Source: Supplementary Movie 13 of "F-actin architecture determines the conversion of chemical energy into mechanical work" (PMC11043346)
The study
The authors enclose purified actin and skeletal muscle myosin II in water-in-oil droplets covered by a lipid monolayer. There are no cells. They change how the actin filaments are organised or stabilised, and measure both the movement of the network and how fast ATP is used.

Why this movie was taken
It compares untreated actin with actin plus 17 µM phalloidin, a compound that stiffens actin filaments and inhibits their depolymerisation. Actin is 6 µM and myosin 50 nM. Left column: "Regular actin"; right column: "+phalloidin". Top row: actin (red) and myosin (green; yellow where it overlaps actin). Bottom row: NADH fluorescence (white) in the same droplets. In this coupled enzyme assay, NADH is oxidised as ADP is converted back to ATP, so its signal dims as ATP is consumed. Droplets are prepared on ice and warmed to 25 °C on the microscope to start the reaction. The printed clock runs from 0 to 20 min, over 21 frames. Scale bars 10 µm; the two columns are at different magnifications.

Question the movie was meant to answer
Does stabilising actin filaments with phalloidin affect the behaviour of the actin-myosin network and its rate of ATP use?

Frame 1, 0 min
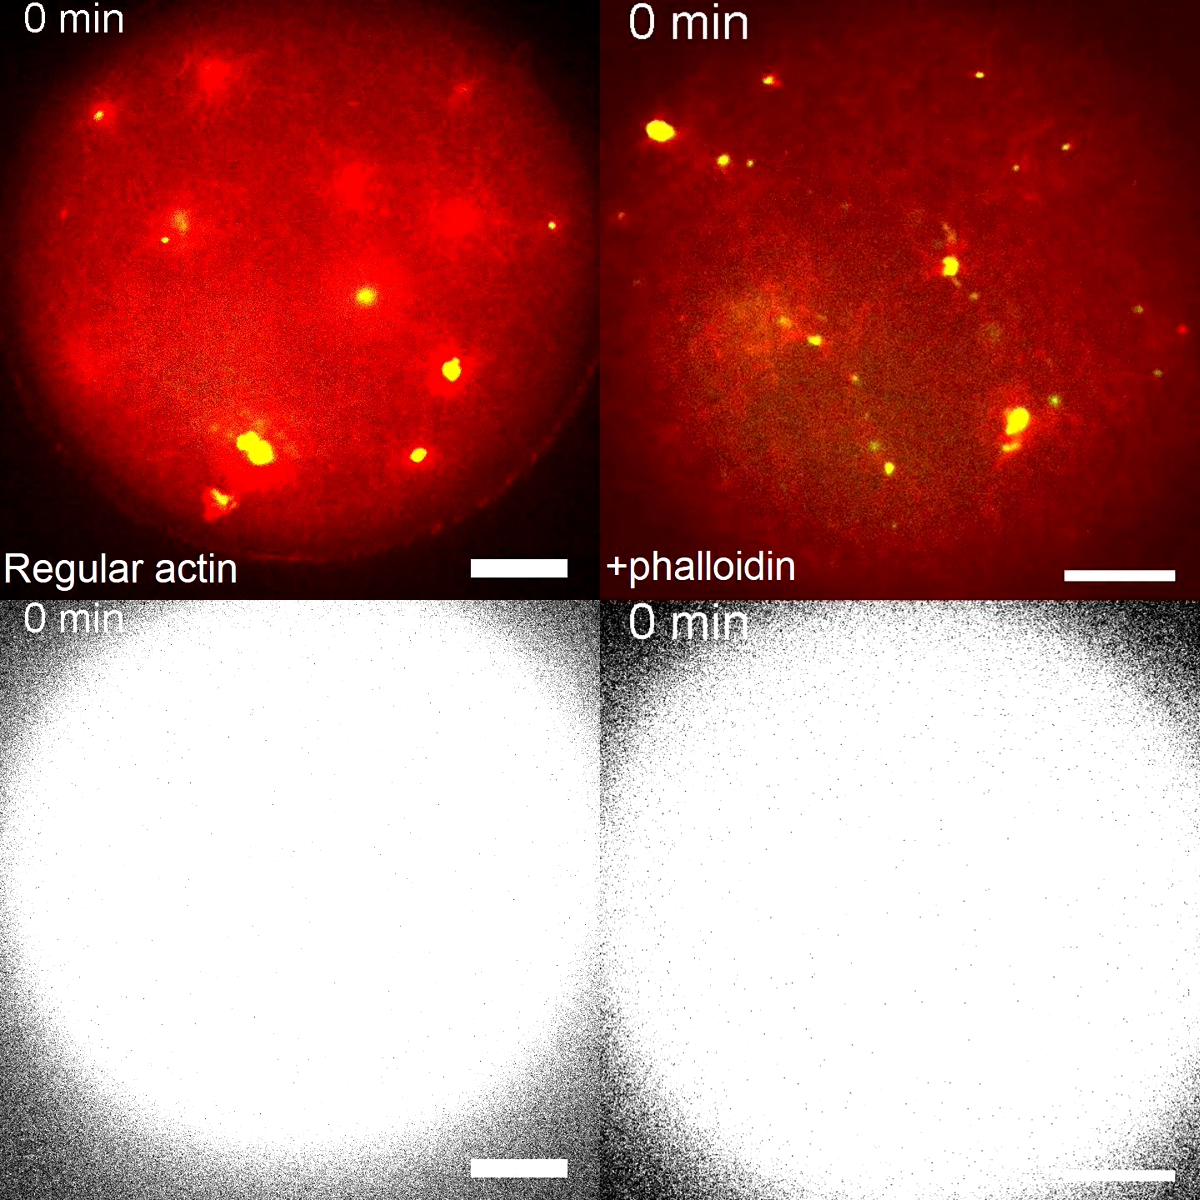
Each droplet is a cell-sized container holding two proteins and a fuel supply. Actin polymerises into filaments, and skeletal muscle myosin II, which generally self-assembles into bipolar filaments, binds neighbouring actin filaments and pulls them past one another, hydrolysing ATP with each motor cycle. Actin also uses ATP, because subunits hydrolyse it after joining a filament and must exchange ADP for ATP before they can be reused. Phalloidin locks subunits in place, so it should suppress that turnover while leaving myosin filaments to pull on. The comparison therefore asks whether turnover shapes contraction and the ATP bill.

At the start, actin fills both droplets as a mostly diffuse network, while myosin is already concentrated in compact foci overlapping actin. In the untreated droplet, actin forms soft halos around several foci; with phalloidin it looks more finely textured, with foci of many sizes. These clusters could reflect early contraction during warming or myosin aggregation during preparation, and one frame cannot separate them. Actin brightness is not a safe comparison between droplets.

NADH is abundant in both droplets, so the fuel assay has hardly been drawn down, although the signal is saturated on this display and early consumption could go unseen.

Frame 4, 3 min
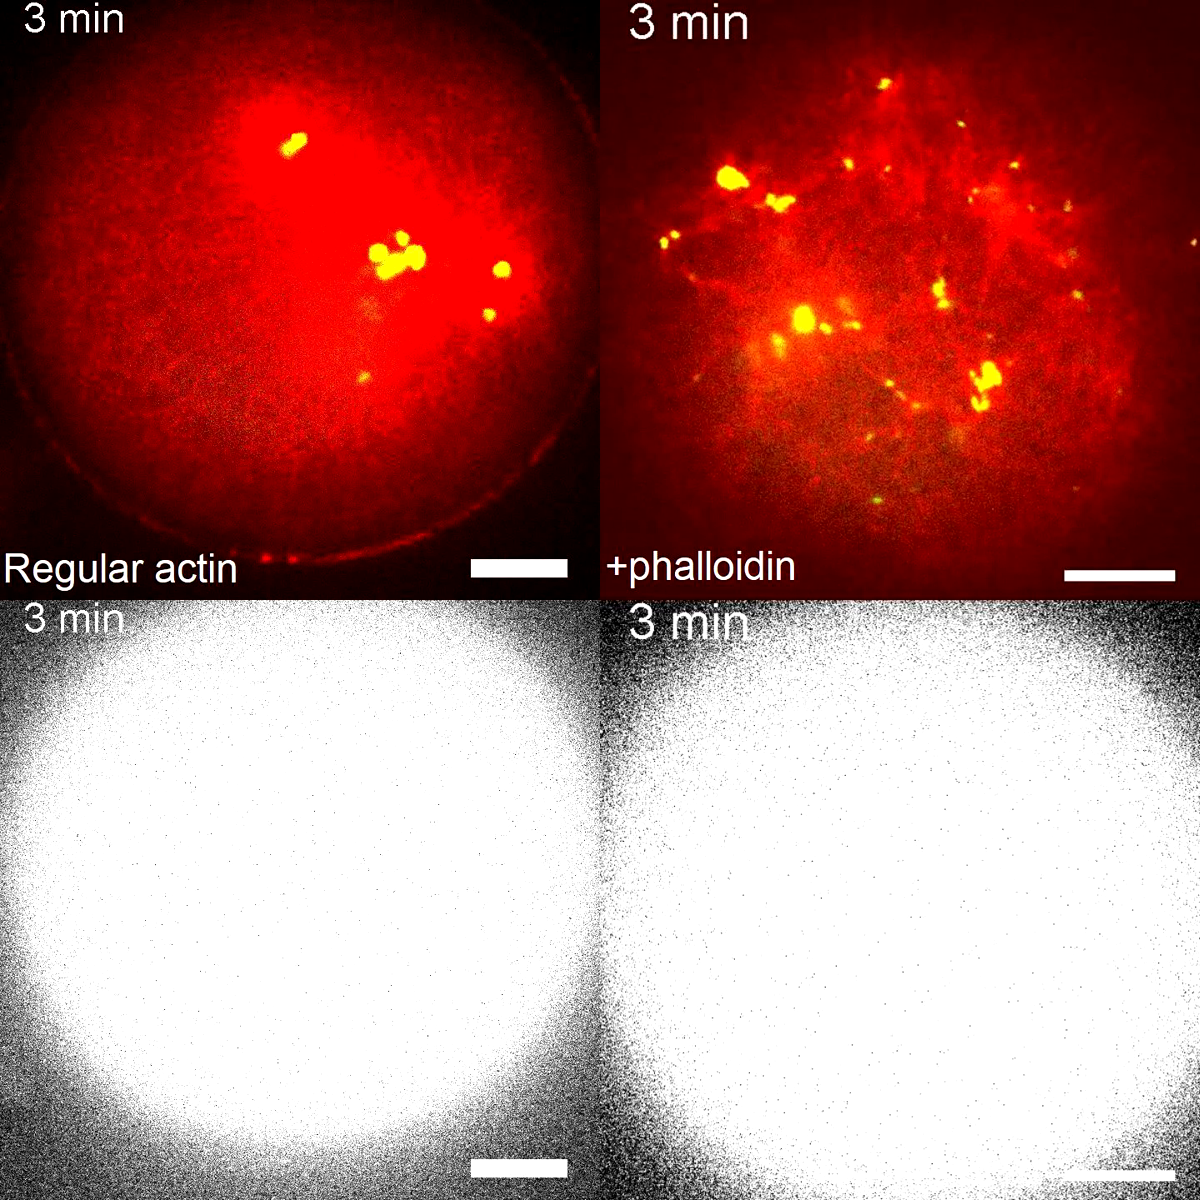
Myosin is now contracting both networks, but the two respond differently. In untreated actin, scattered foci give way within about two minutes to a few, several packed side by side in an off-centre group. Actin gathers into a broad, smooth cloud around them and thins toward the opposite side, where a faint rim stays at the droplet boundary. Foci cannot all be followed between frames, and some may have left the focal plane, but the shared gathering of actin and myosin favours motor-driven contraction over passive myosin aggregation. In the study's companion movie with blebbistatin, which inhibits the motor, foci start scattered and stay scattered, so clusters can form without motor work but do not converge.

With phalloidin, many foci stay separate and roughly keep their arrangement while the outer ones move inward, one by nearly 8 µm. Actin becomes fibrous, with strands linking foci, and its outer region thins. Stabilised filaments are probably long-lived enough to connect foci into a network that contracts as a whole, so turnover is evidently not required to start contraction. Phalloidin-stabilised actin also contracts under myosin II in another purified system [PMC5007339].

NADH remains saturated in both droplets, so ATP use cannot yet be compared.

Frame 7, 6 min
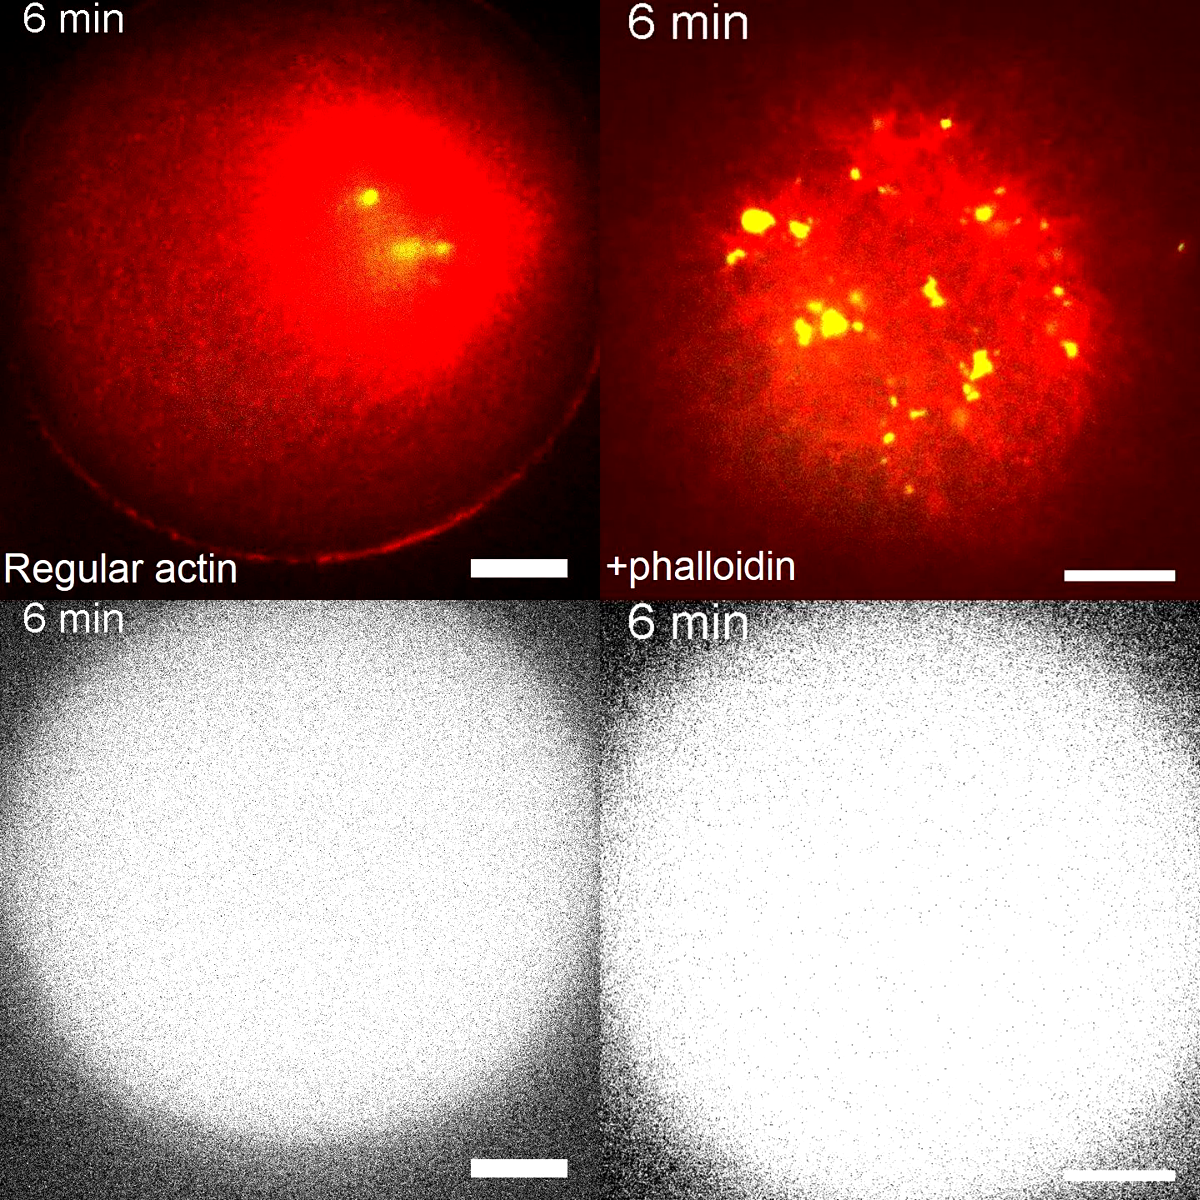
Myosin keeps contracting both networks, but untreated actin is converging on one off-centre cluster while phalloidin-treated actin shrinks as a connected, multi-focus network. In the untreated droplet, the upper focus travels about 9 µm toward the others, and actin gathers into a rounder, denser cloud around them. Between 4 and 5 min their sharp outlines give way to a hazy glow, which probably means they left the focal plane rather than dispersed. Actin still fills the rest of the droplet thinly, as expected if filaments shed subunits during contraction.

With phalloidin, outer foci move inward 4–6 µm while central ones barely shift, and actin fills in between them. Most of this movement precedes 5 min. Durable links probably resist further compaction and keep foci from merging.

NADH now visibly dims throughout the untreated droplet, as expected if ADP and NADH diffuse quickly, while it stays near saturation with phalloidin. That hints at slower ATP use, but different starting levels under saturation, or bleaching, could contribute.

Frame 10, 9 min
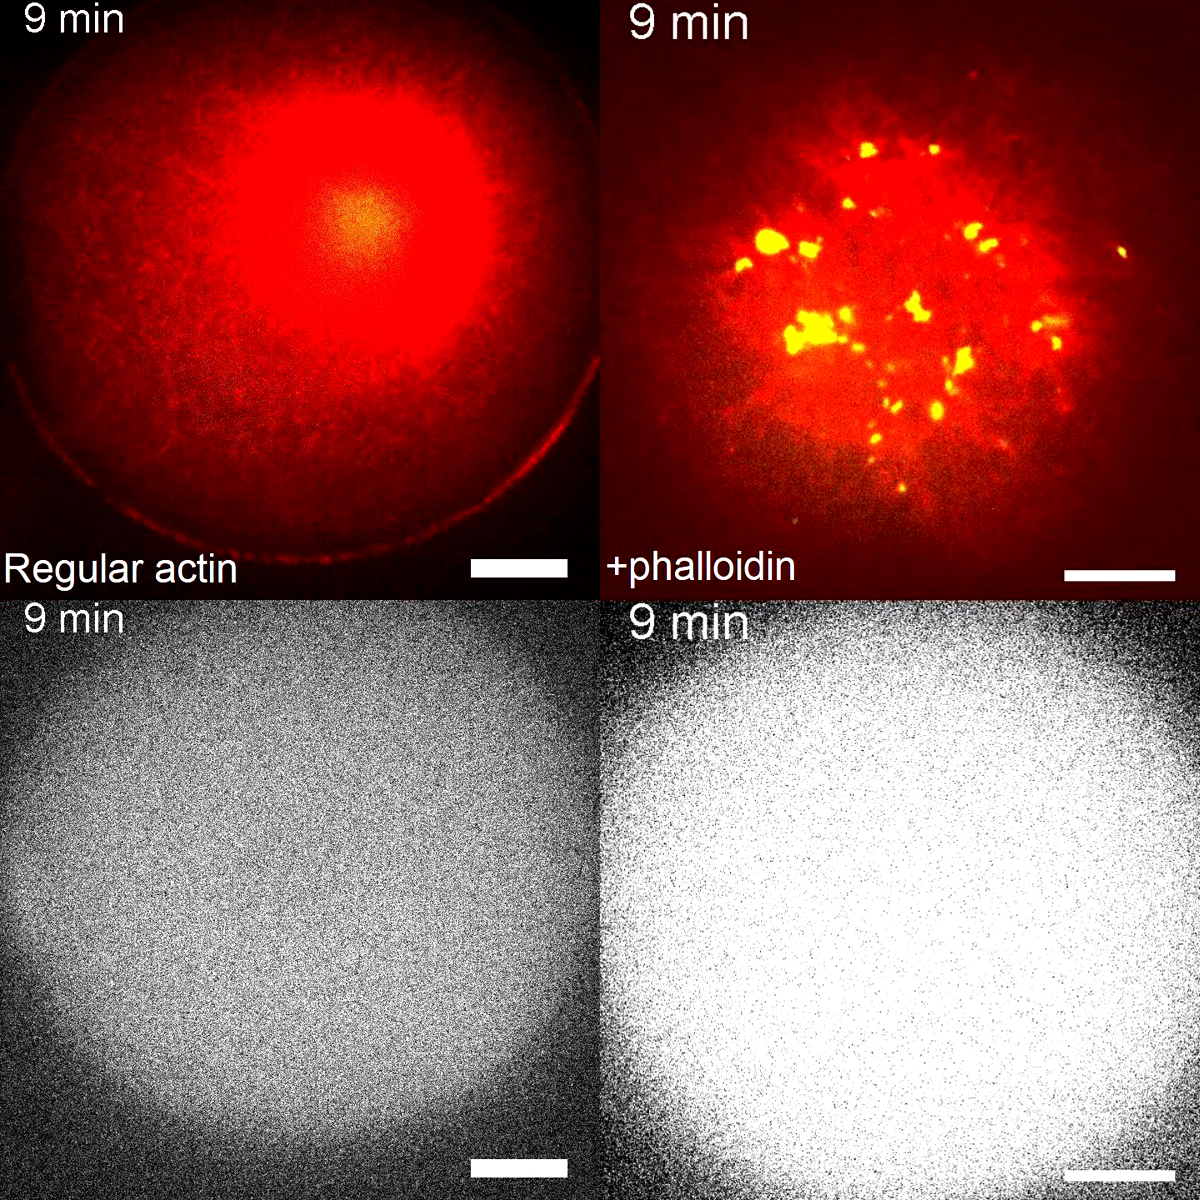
Myosin has gathered the untreated network into a single contracted centre, yet ATP use continues at a steady pace. The last sharp myosin foci move together by 7 min, then only a soft myosin glow remains at the heart of a rounder actin cloud. Sharp foci had reappeared before this haze returned, so the glow probably still comes from a cluster outside the focal plane. Thin actin persists around it.

NADH in the untreated droplet falls minute by minute, even as large-scale movement slows. Myosin probably keeps cycling within the compacted network, and actin turnover could add to the cost, but this assay cannot separate them.

With phalloidin, outer foci creep inward, most by 1–3 µm, and the network shrinks slightly. Neighbouring foci left of centre join into a larger cluster, so stabilised links limit merging rather than prevent it. NADH there loses only a little brightness, which strengthens the case for slower ATP use, although near-saturation still prevents a rate estimate.

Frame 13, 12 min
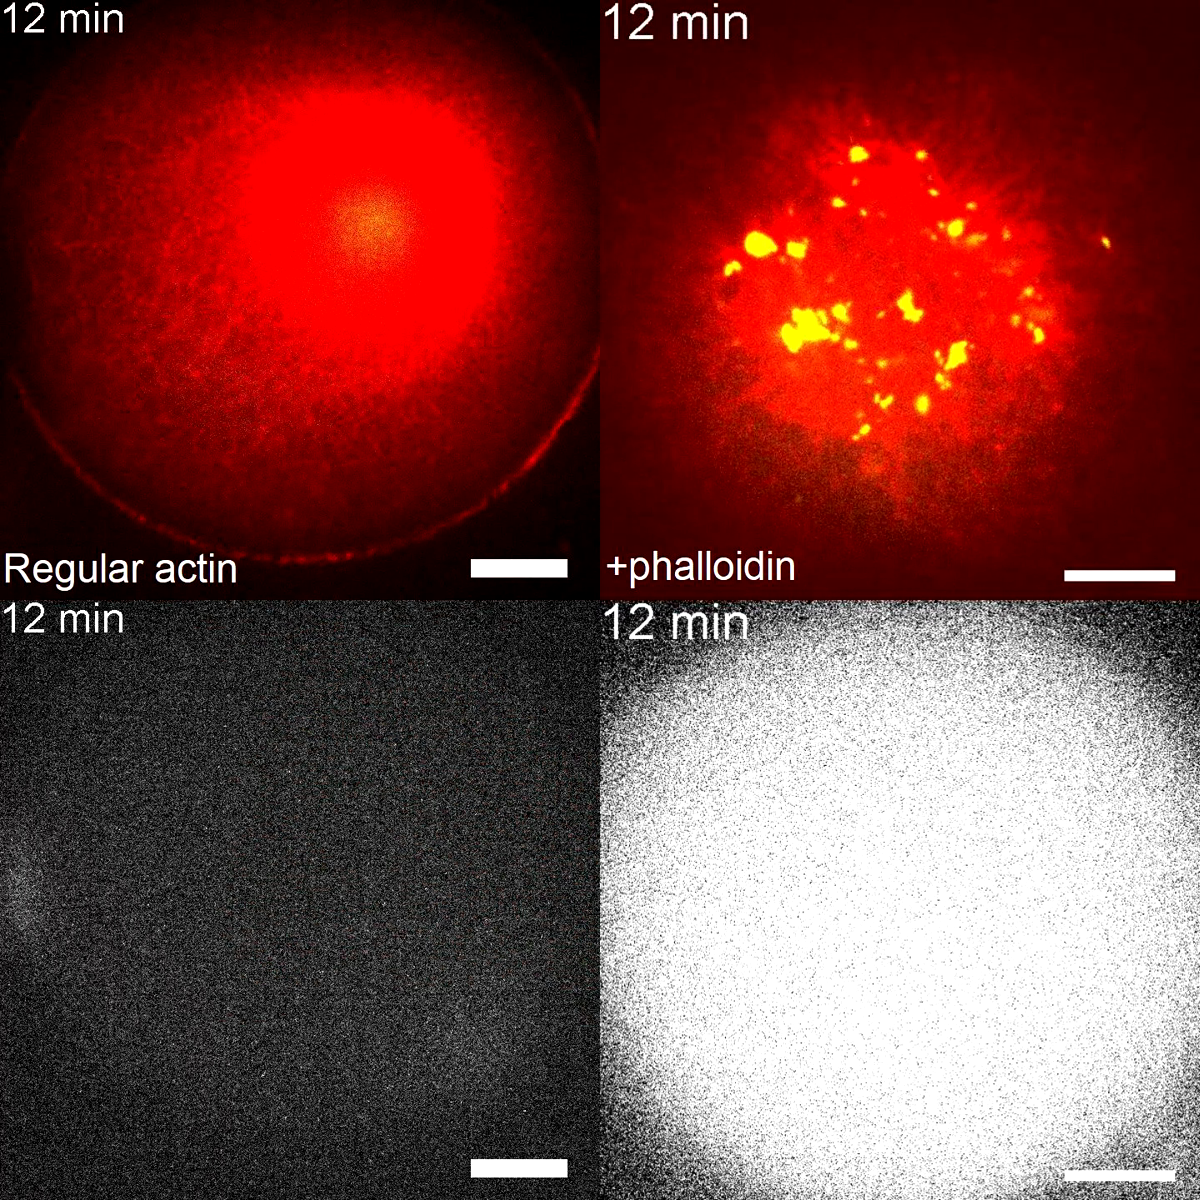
Untreated actin and myosin have almost used up the NADH, so this droplet can no longer report ATP use. NADH falls every minute until the droplet barely stands out from its surroundings at 12 min. NADH loss does not show that ATP itself has run out, because regeneration can continue while its own substrate lasts. The contracted actin cloud and hazy myosin centre hardly change, so most ATP spent here no longer produces large-scale movement. Heads cycling against a compacted network probably account for much of it.

With phalloidin, contraction has nearly stalled. Once the shared drift is discounted, foci on opposite sides draw together by only about 1 µm, and clusters stay separate. NADH remains near saturation, making slower ATP use the likelier reading; bleaching alone would fit only if exposure or starting levels differed. Lost turnover could save ATP directly, but stiff, durable links may also load myosin and slow its cycle.

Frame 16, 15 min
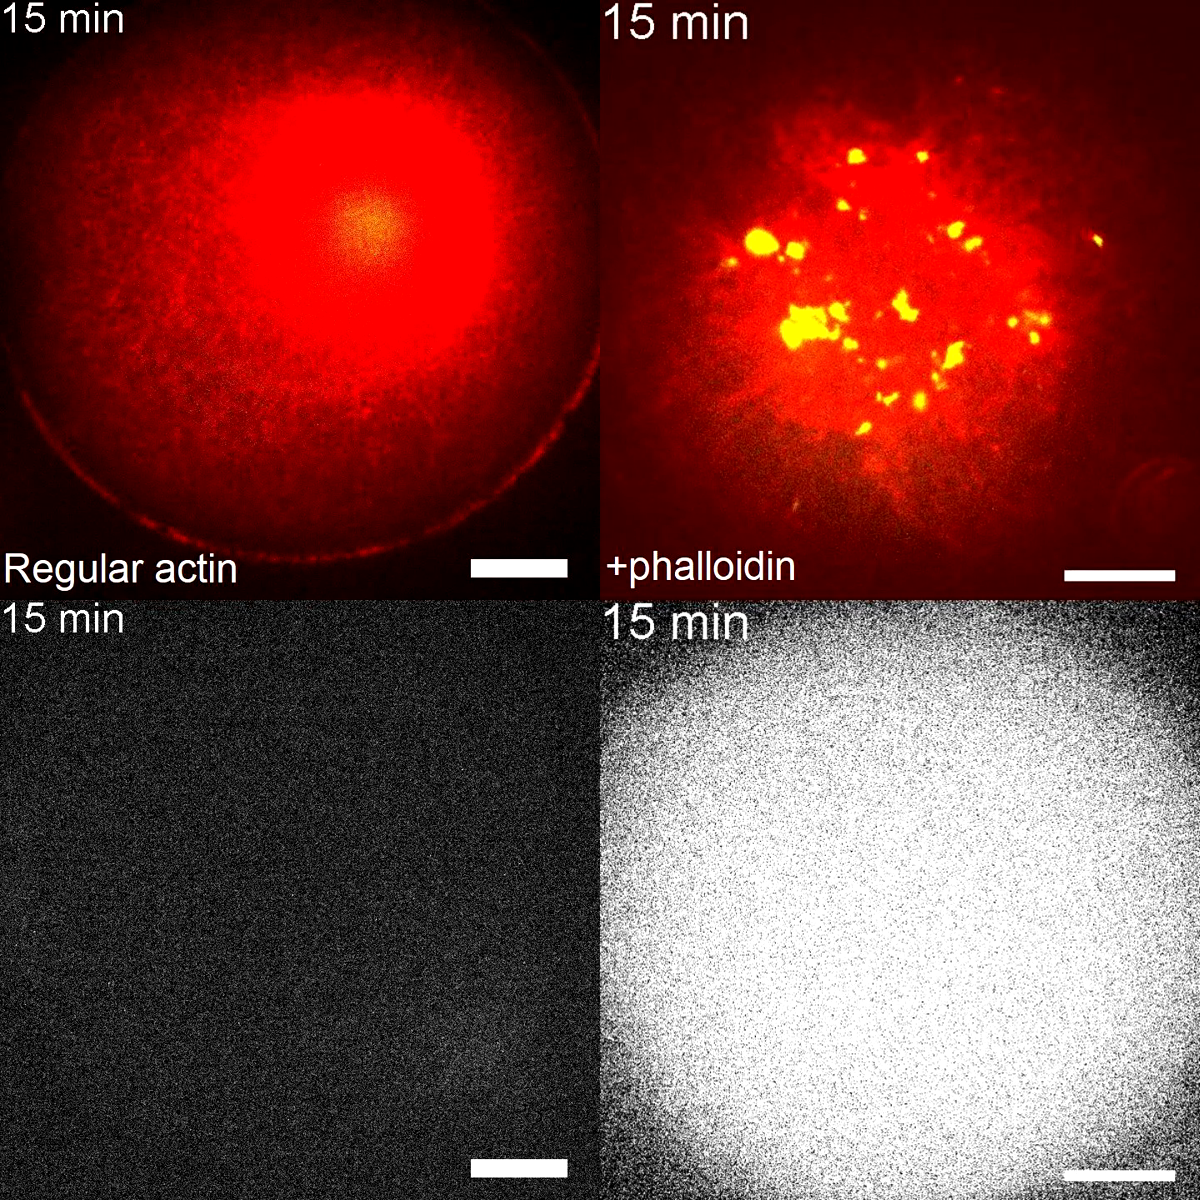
The phalloidin droplet keeps losing NADH slowly although its network has practically stopped contracting. NADH dims a little with each minute, so the loss from saturation is now plain. The droplet margin greys first, probably because signal there was already weaker and less saturated, not because ATP is used faster at the edge. Over the same interval the larger myosin foci hold their spacing, and a few outlying foci creep inward by less than 1 µm. Stiff, durable actin links probably hold the network in mechanical balance, and motors may keep cycling without net shortening. Nothing here identifies myosin as the consumer, however. In the study's companion movies, droplets with actin alone or with blebbistatin-inhibited myosin also dim slowly, and a droplet without either protein greys somewhat at its margin. Bleaching or ATP use unrelated to contraction could therefore supply part of this loss.

In the untreated droplet, the last faint NADH signal reaches background by 13 min and stays flat, ending its usefulness as an ATP readout. The actin cloud and hazy myosin centre persist without clear relaxation or further contraction. That persistence does not prove motor activity, since myosin lacking ATP would also stay bound to actin, in rigor.

